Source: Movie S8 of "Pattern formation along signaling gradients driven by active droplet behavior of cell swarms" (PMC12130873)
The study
The authors spot Dictyostelium cells on lawns of their food bacteria (Klebsiella) on agar. Cells feed and migrate by chemotaxis at the edge of the lawn as a dense group, called a swarm, at the 'feeding front'. Light sheet imaging, cell tracking and mathematical modelling are used to study the group's movement and its relation to cell fate.

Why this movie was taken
To track single cells in 3D, at a higher frame rate and smaller field of view than the study's overview movies. Cells are AX2 with H2B-mCherry, which marks nuclei (white here). Bacteria are present but not imaged. No drug treatment is mentioned. The two panels are unlabelled; by analogy with a related movie, the top is probably a side view and the bottom a view from above, both maximum projections. The printed clock runs 00:00 to 13:20, probably min:s (about 4 s per frame). Scale bar 100 µm.

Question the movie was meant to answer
How do individual cells move within the group, and does their movement depend on where they are in it?

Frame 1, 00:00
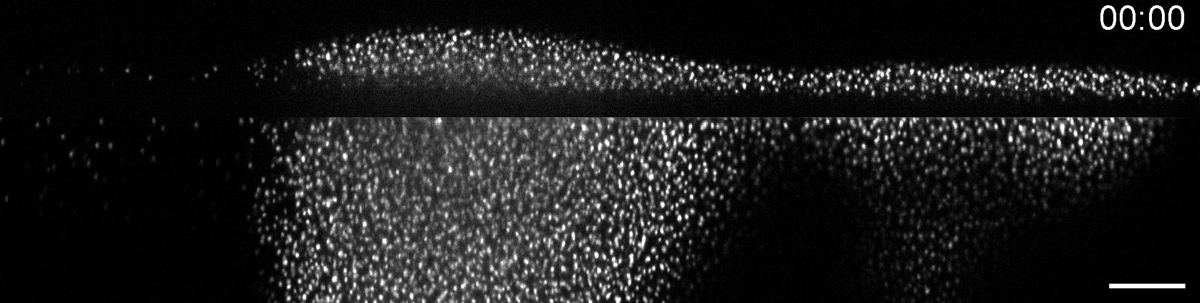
The dense dome in this frame is a swarm of Dictyostelium amoebae, a multilayered crowd of single cells held together partly by shared signals. In feeding fronts generally, amoebae sense folate and other bacterial products, degrade the folate, and engulf the bacteria. The group thus steepens the gradient it follows, as cells at the food edge meet fresh attractant while those behind find little. Starving cells left behind can later relay cAMP and aggregate. H2B-mCherry marks only nuclei, so each spot stands for roughly one cell, while pseudopods, bacteria and attractants go unseen. Tracking nuclei every few seconds will test whether cells advance together, wander or exchange places, and whether speed or direction depends on depth and distance from the edge.

At the start, the swarm is already established. It is about 600 µm long and several cell layers thick, with a fairly abrupt, loosely packed margin facing a zone of scattered cells. The opposite flank tapers into a thinner second group, joined by a narrow bridge, possibly cells being left behind. I suspect the abrupt margin leads and the scattered cells are foraging ahead, but one frame cannot show direction. The hazy interior probably reflects light scattering and overlapping nuclei.

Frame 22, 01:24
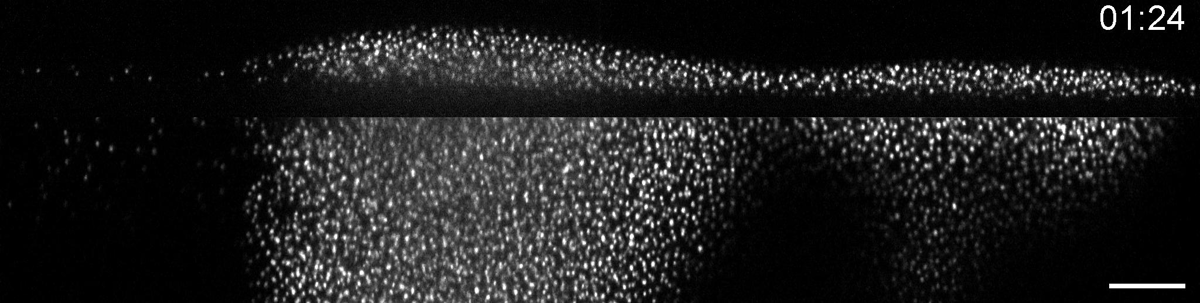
The swarm is travelling toward the scattered cells, which supports the guess that its abrupt margin leads. Both that margin and the crest of the dome move roughly 10–15 µm the same way in 84 s, about 8 µm/min, while the dome keeps its shape; the ragged opposite flank follows less clearly so far. A matching shift of front and crest suggests travel rather than mere spreading, at an ordinary pace for a crawling amoeba. Probably cells at the margin follow fresh bacterial attractant while cells behind follow the gradient that the group's own consumption leaves.

The cells do not ride as a rigid block. In the side view, nuclei in the upper layers advance at about 10 µm/min, while those near the agar manage only about 5, so the upper cells slide forward over the lower ones. The lower cells may be held back by contact with the agar or may be less well oriented; nuclei alone cannot say which.

The scattered cells barely move as a population. Cells in the bridge crawl toward the swarm at about 10 µm/min, but the second group itself shows no net motion, so it is not following.

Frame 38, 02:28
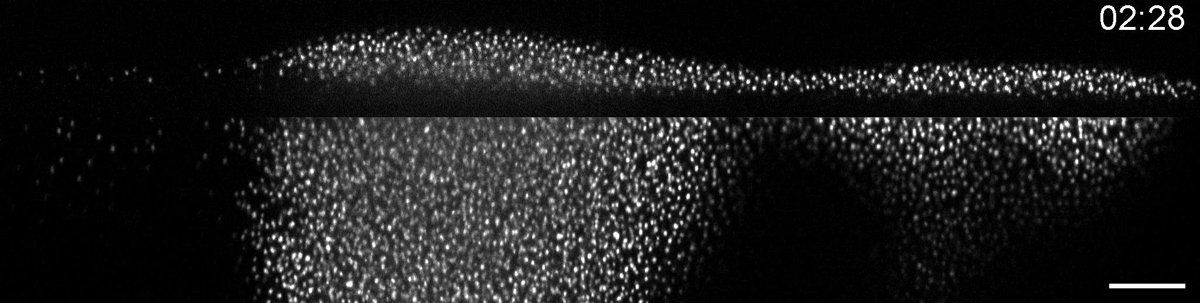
The swarm goes on travelling at a steady pace while its cells change places. Over these 64 s its front margin and crest each gain roughly 9 µm, about one cell's width, and the rear flank follows by a similar amount. The advance of the whole is therefore no slower than that of its average cell.

At the loose margin most nuclei step forward a few micrometres in 20 s, each with its own sideways component, and few stay where they were. A small cell-poor notch persists among them. This fits amoebae that crawl individually, without locked neighbours, but share a heading. Inside the dome, nuclei near the top again move at about 11 µm/min and those near the agar at about 4, so the changing pattern seen from above comes partly from layers sliding past one another.

The scattered cells shift individually without a shared heading. The thinner rear group stays in place, while bridge cells continue to leave it for the swarm, as though only those within reach of the swarm's gradient can still follow. The gradient itself is unseen here.

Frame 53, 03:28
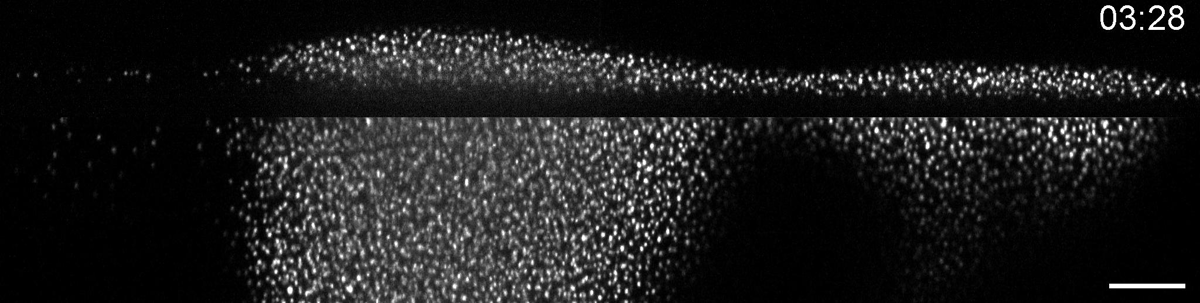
The swarm advances as a body into the territory of the scattered cells. Over this minute its front margin and crest each move roughly 10 µm, about a cell's width, and the rear flank draws in by a comparable distance, so this is travel rather than loosening of the edge.

At the margin the cell-poor notch is now less distinct, as nuclei come to occupy part of it. Individual amoebae thus step into gaps while the edge as a whole keeps moving, probably toward bacterial attractant.

Behind the margin, the nuclei form a broad forward stream with sideways wandering superimposed on it. The stream is layered: cells in the upper part of the dome move at about 10 µm/min and cells close to the agar at about 3. Since the front moves at a pace between the two, upper cells must be gaining on the margin and deep cells losing ground to it, which would slowly carry cells around the swarm. The scattered cells show no shared heading, and the rear group remains in place.

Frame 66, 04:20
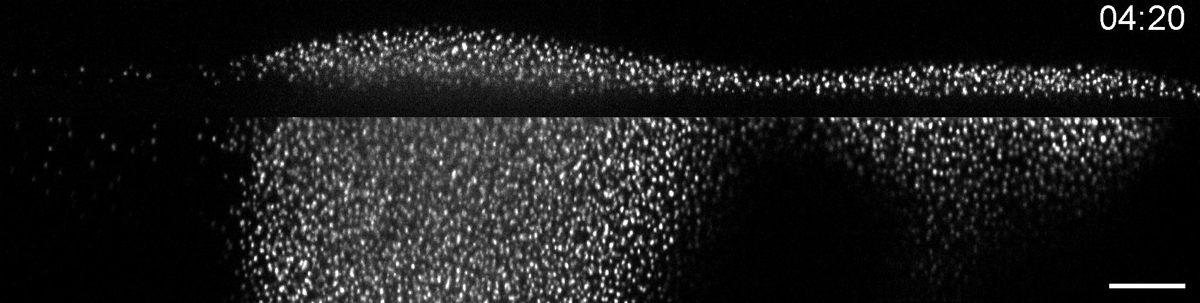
The swarm keeps travelling over these 52 s, its front margin gaining another 6–10 µm and its rear flank following by at least part of that. The dome's shape hardly changes.

Toward the rear, where the swarm thins and nuclei separate better, the cells clearly stream forward: most move at about 11 µm/min and very few pause or turn back. They are faster than the average of the dome, probably because here the view from above reaches mainly the fast upper cells. They still wander sideways past one another, which suggests loose, transient contacts rather than a bonded sheet pulled along from the front. Cells this far back, several hundred micrometres from the margin, evidently still have a direction to follow, or take it from their neighbours.

The scattered cells ahead drift toward nothing in particular, averaging about 1 µm/min along the swarm's axis. In other work, vegetative amoebae are round and slow, whereas starved ones are elongated and fast (PMC2581918). These outliers may therefore be feeding, but with bacteria unseen I cannot confirm it.

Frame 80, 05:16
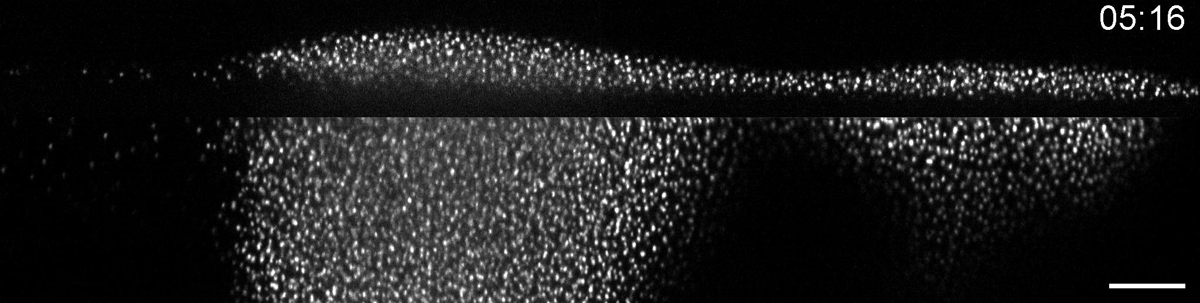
The swarm moves on by about another cell's width in 56 s, with front, crest and rear flank all shifting roughly 6–10 µm the same way. Individual crawling therefore does not cancel out; it adds up to steady travel. Nuclei in the upper layers again outpace those near the agar, by about 10 to 4 µm/min, so position within the swarm matters for movement, at least with depth.

The side view suggests different surroundings for the two populations. The scattered cells lie in roughly one thin layer, centred about 10–15 µm higher than the thin bridge behind the dome. They are probably riding on or in bacteria not yet eaten: where this study labels bacteria in a similar swarm, the outlying cells sit within the uneaten layer, and the ground behind has been largely cleared. A tilted agar surface would look similar here.

These cells crawl individually at only a few micrometres per minute without a shared heading. With food on all sides they would have little gradient to follow, which may be why they do not join the march. The rear group keeps its place.

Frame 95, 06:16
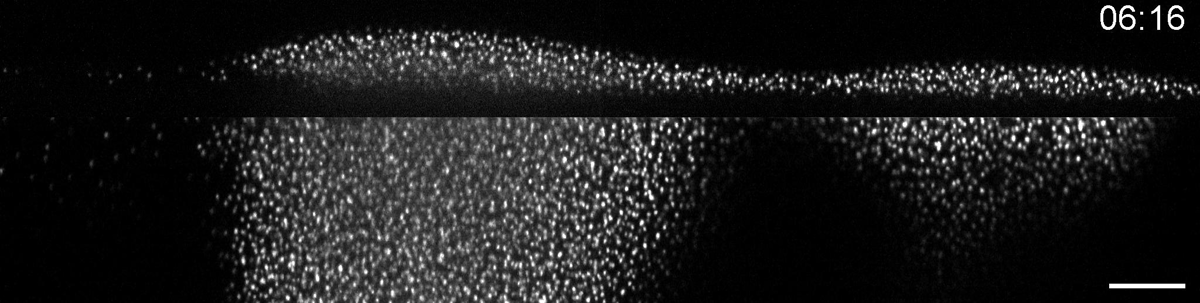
The swarm gains roughly another 10 µm at its front over this minute, somewhat more along some stretches than others, and its rear flank follows by a similar amount. The uneven edge fits amoebae advancing individually, probably toward fresh bacterial attractant, within a group that moves together.

In the crowded interior the pattern of nuclei seems to dissolve within 8–12 s, although a cell crawling at 10 µm/min covers only about 2 µm in that time. Much of this apparent turnover comes from depth. Upper nuclei travel at about 11 µm/min and those near the agar at about 4, so over a minute the layers slip past each other by some 7 µm, and nuclei at different depths keep crossing when seen from above. Real exchange of neighbours within one layer is slower. Seen from the side, where the layers separate, many nuclei keep a steady forward course for a minute or more.

The cells ahead stay sparse and without a shared heading. The rear group remains in place, and its bridge to the swarm is losing cells.

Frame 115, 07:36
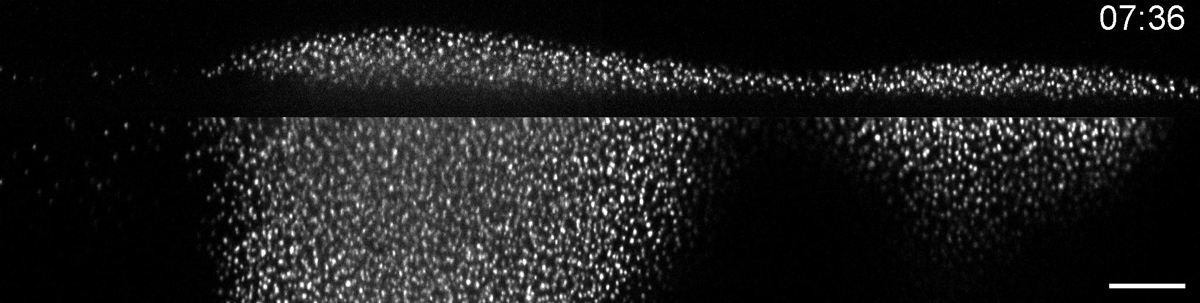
The swarm continues its march, the front gaining roughly 10–14 µm in 80 s and the crest following, so the edge is not merely loosening. The outermost nuclei enter ground held by scattered cells, some of which are probably being overtaken and absorbed into the margin.

The rear boundary shifts little in this interval, yet the cells along it keep moving forward at about 9–10 µm/min. Both can be true if new cells arrive from behind as others move on, and the remaining bridge cells do crawl toward the swarm at about 10 µm/min. The swarm's tail is thus probably being fed by stragglers pulled out of the bridge, which makes its rear edge a poor marker of how fast its members travel.

The bridge is now sparse from above, though a thin chain of nuclei persists in the side view. The second group sends cells no further forward as a body: its nuclei are active but go nowhere on average, so loss of direction rather than loss of motility probably keeps it behind.

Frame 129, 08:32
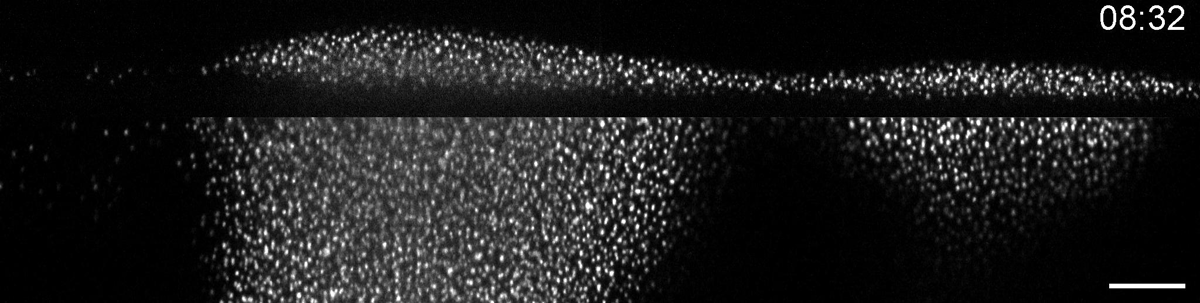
The swarm advances by roughly another 5–11 µm at its front in these 56 s, with the crest moving the same way, so its travel neither stalls nor hurries.

At its crest the dome is about 80 µm thick, many cells deep, and this depth divides the movement. Upper nuclei stream toward the margin at about 12 µm/min, while nuclei close to the agar creep forward at about 4 and hold a less consistent course. Cells on top have no agar to grip, so they must be crawling on the cells beneath or carried by them; a crawling speed that adds up from layer to layer would produce this profile, and so would stronger guidance near the top. In this study's recording of a similar swarm with labelled bacteria, most bacteria lie ahead of and under the leading edge, with some remaining beneath the body. Many cells in this dome therefore probably have little to engulf and depend on diffusing attractants for direction.

Several scattered cells ahead barely change position, consistent with slow, feeding amoebae, while the rear group stays in place.

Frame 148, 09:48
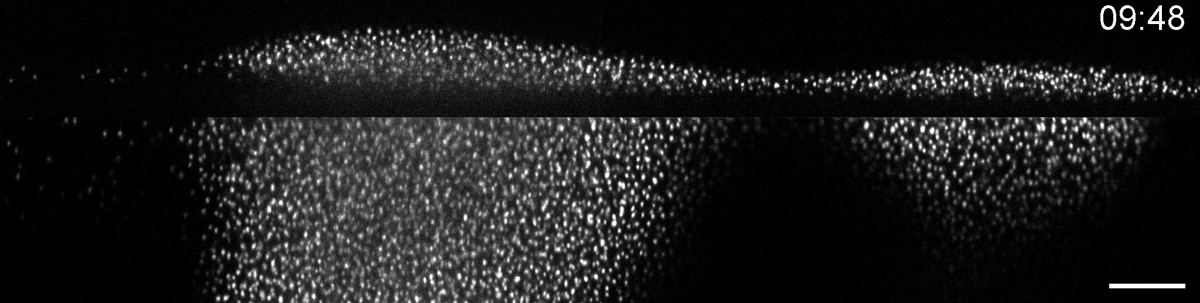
The swarm moves forward by another 7–10 µm in 76 s, and single cells show how its members achieve this. In the front half of the dome, an unusually bright nucleus follows an oblique path, roughly 10 µm toward the margin and nearly as much sideways in about a minute, at 10–12 µm/min. That is an ordinary crawling speed and fits a cell biased toward the food but deflected around its neighbours. It is not an exception: nuclei around it advance at about 7 µm/min on average, with wide differences. Some cover 20 µm toward the margin, while roughly one in eight gains almost nothing.

The shared heading is therefore a strong bias on top of individual wandering, as expected of cells reading a gradient one by one. The second group makes the contrast plain. Its cells crawl at least as actively, yet neighbours head in all directions and the group goes nowhere. Scattered cells ahead move more slowly than either. So swarm membership goes with a common direction more than with the ability to crawl.

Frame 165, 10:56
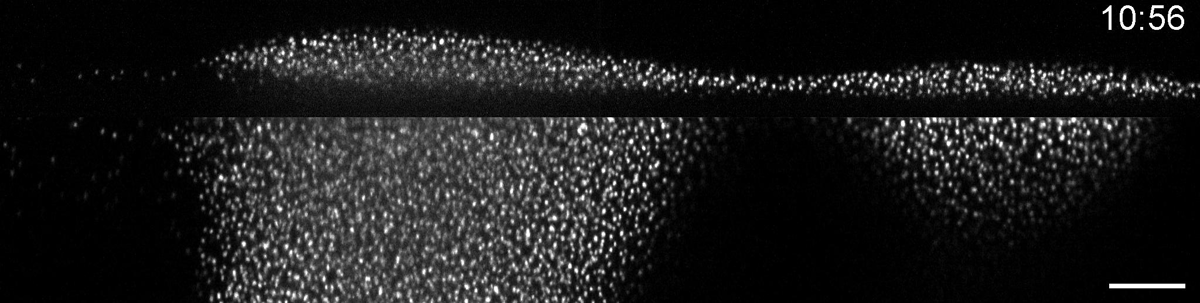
The swarm advances about 10 µm at its front in 68 s, its rear flank draws in by a similar distance, and most of the cells inside it share that heading. In the middle and rear of the dome, nuclei that can be followed throughout average about 10 µm/min toward the front, and only about one in twenty stalls or drops back. Neighbours often move side by side.

These nuclei go slightly faster than the swarm itself, which travels at about 8 µm/min. They are mostly in the better-resolved upper layers; nuclei near the agar advance at only about 5 µm/min in the side view. The faster cells are therefore balanced mainly by slow cells beneath them rather than by cells crawling backward. Relative to the moving swarm, the upper layers flow forward and the lowest layers slip rearward, a slow rolling that would bring interior cells to the margin if it persists. I have not followed one cell all the way round.

The second group stays behind without net motion, and few bridge cells remain.

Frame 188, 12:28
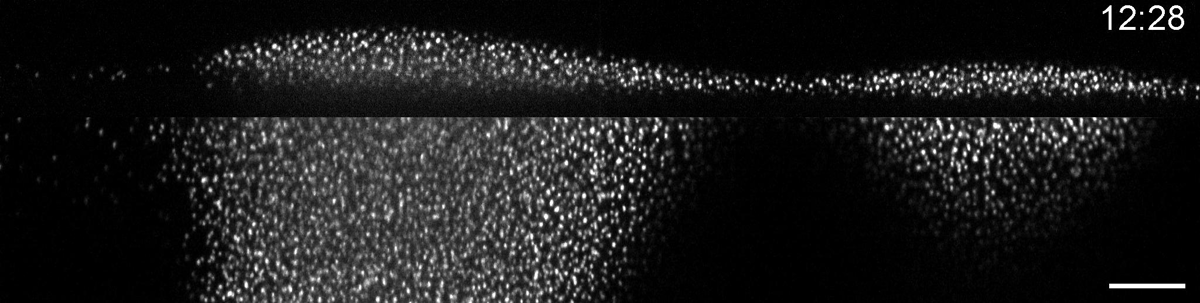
The swarm's body is travelling: over these 92 s its front gains roughly 9–15 µm on average, its rear edge recedes toward the dome by about 14 µm, and nuclei along the rear stream forward at about 11 µm/min. The front is uneven. Along one stretch scattered nuclei lie up to about 20 µm beyond the earlier margin, partly perhaps because overtaken foragers are now counted as swarm cells.

The matching shift of front and rear means the group keeps its length of nearly 600 µm. Cells following a gradient left by their neighbours' feeding would do this, since those that fall behind meet depleted ground and only those near the group still sense which way to go.

Behind, the bridge has almost emptied from above, leaving a thin chain in the side view. The second group's borders have drawn inward on both sides. Its far fringe is dim, but nuclei there move inward, so the narrowing is not only loss of signal. It is becoming a separate clump.

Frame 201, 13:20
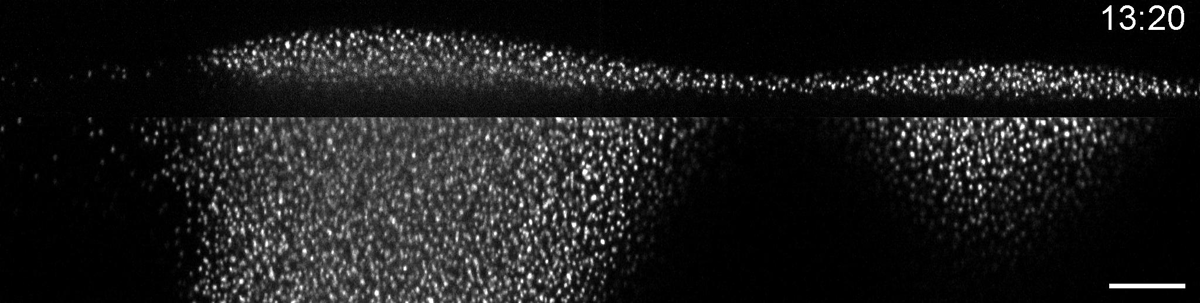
The swarm ends the movie cohesive and still on the move, with front, crest and rear flank each shifting roughly 5–14 µm the same way over these 52 s.

At the front margin, a small cluster of bright nuclei drifts about 5 µm, close to the average of its neighbours, which gain about 7 µm/min. Those cells are keeping pace rather than stopping, though about one in seven nuclei there does make almost no headway, perhaps while feeding. Farther back, nuclei seen from above move at about 11–12 µm/min. The margin is thus a place where cells arriving quickly from behind slow down, which would keep the group dense as its edge creeps forward. Depth still matters: upper nuclei move at about 10 µm/min and those near the agar at about 5.

From above, the second group is now separated from the swarm by a nearly empty gap, though a chain one or two nuclei thick still links them in the side view. Tracks in three dimensions would show whether cells that slow at the front later sink and drift rearward beneath the others.

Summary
A feeding-front swarm travels because its cells remove the bacteria and attractants around them, creating a gradient they climb; self-generated gradients are known for Dictyostelium and folate (PMC7066204) but unseen here. The swarm moves steadily throughout. Its front is about 25–30 µm farther out by 03:28, 45–55 µm by 06:16, 80 µm by 09:48 and 110 µm by 13:20. The crest and rear flank shift the same way by roughly 120 and 100 µm. The whole dome therefore travels at about 7–8 µm/min, keeping its length of nearly 600 µm and its height of about 80 µm. Drift of the field cannot explain this: the scattered cells ahead average only about 1 µm/min along the same axis, and the second group shows no net motion. Meanwhile the bridge to that group thins from about 30 µm to about 8 µm. It nearly empties in the view from above, though the side view still shows a thin chain of nuclei at the end.

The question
Cells crawl individually but share a heading, and their movement depends on where they are. Depth matters most. Nuclei in the top 12 µm advance at about 11 µm/min, those 36–48 µm down at about 6, and those below 60 µm at about 3. The upper paths are also straighter and better aligned with travel. The difference holds throughout the movie. The authors describe the same contrast in a related swarm: more directional movement at the top than at the floor. Along the swarm, all regions move forward, but cells within about 40 µm of the margin move at about 7–8 µm/min, whereas surface cells 100–200 µm behind it reach 13–15. Outside the swarm, scattered cells are slow and lack a shared heading, and cells of the second group crawl actively in all directions. Why deep cells are slower is not shown: friction with the agar, feeding or weaker guidance could each contribute. Deep nuclei are dimmer and fewer could be followed.

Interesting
1. The swarm probably rolls as it travels. Upper cells outpace the front by about 3 µm/min and the deepest lag it by about 4, so relative to the swarm cells flow forward above and rearward below. I am confident of the speed difference, but no cell was followed all the way round; sparse labelling and 3D tracks lasting an hour would test it.

2. The bridge empties mainly because its cells rejoin the swarm. Over 90% of those followed crawl toward it at about 9–11 µm/min, while cells at the second group's near edge move in both directions. A divide thus forms between cells that still share the swarm's heading and cells that do not. I am confident of the directions; the guess that a fading attractant gradient sets the divide needs a sensor for the attractant or labelled bacteria.

3. The second group is probably a shed clump. Its area seen from above falls by about a fifth and nuclei at its far fringe move inward, so the compaction is not only dimming. cAMP aggregation is an unlikely cause: in this study's colony movie, cells lacking the adenylyl cyclase ACA also leave round clumps behind the front. Cell–cell adhesion or surface tension may round it up; blocking adhesion would test this.

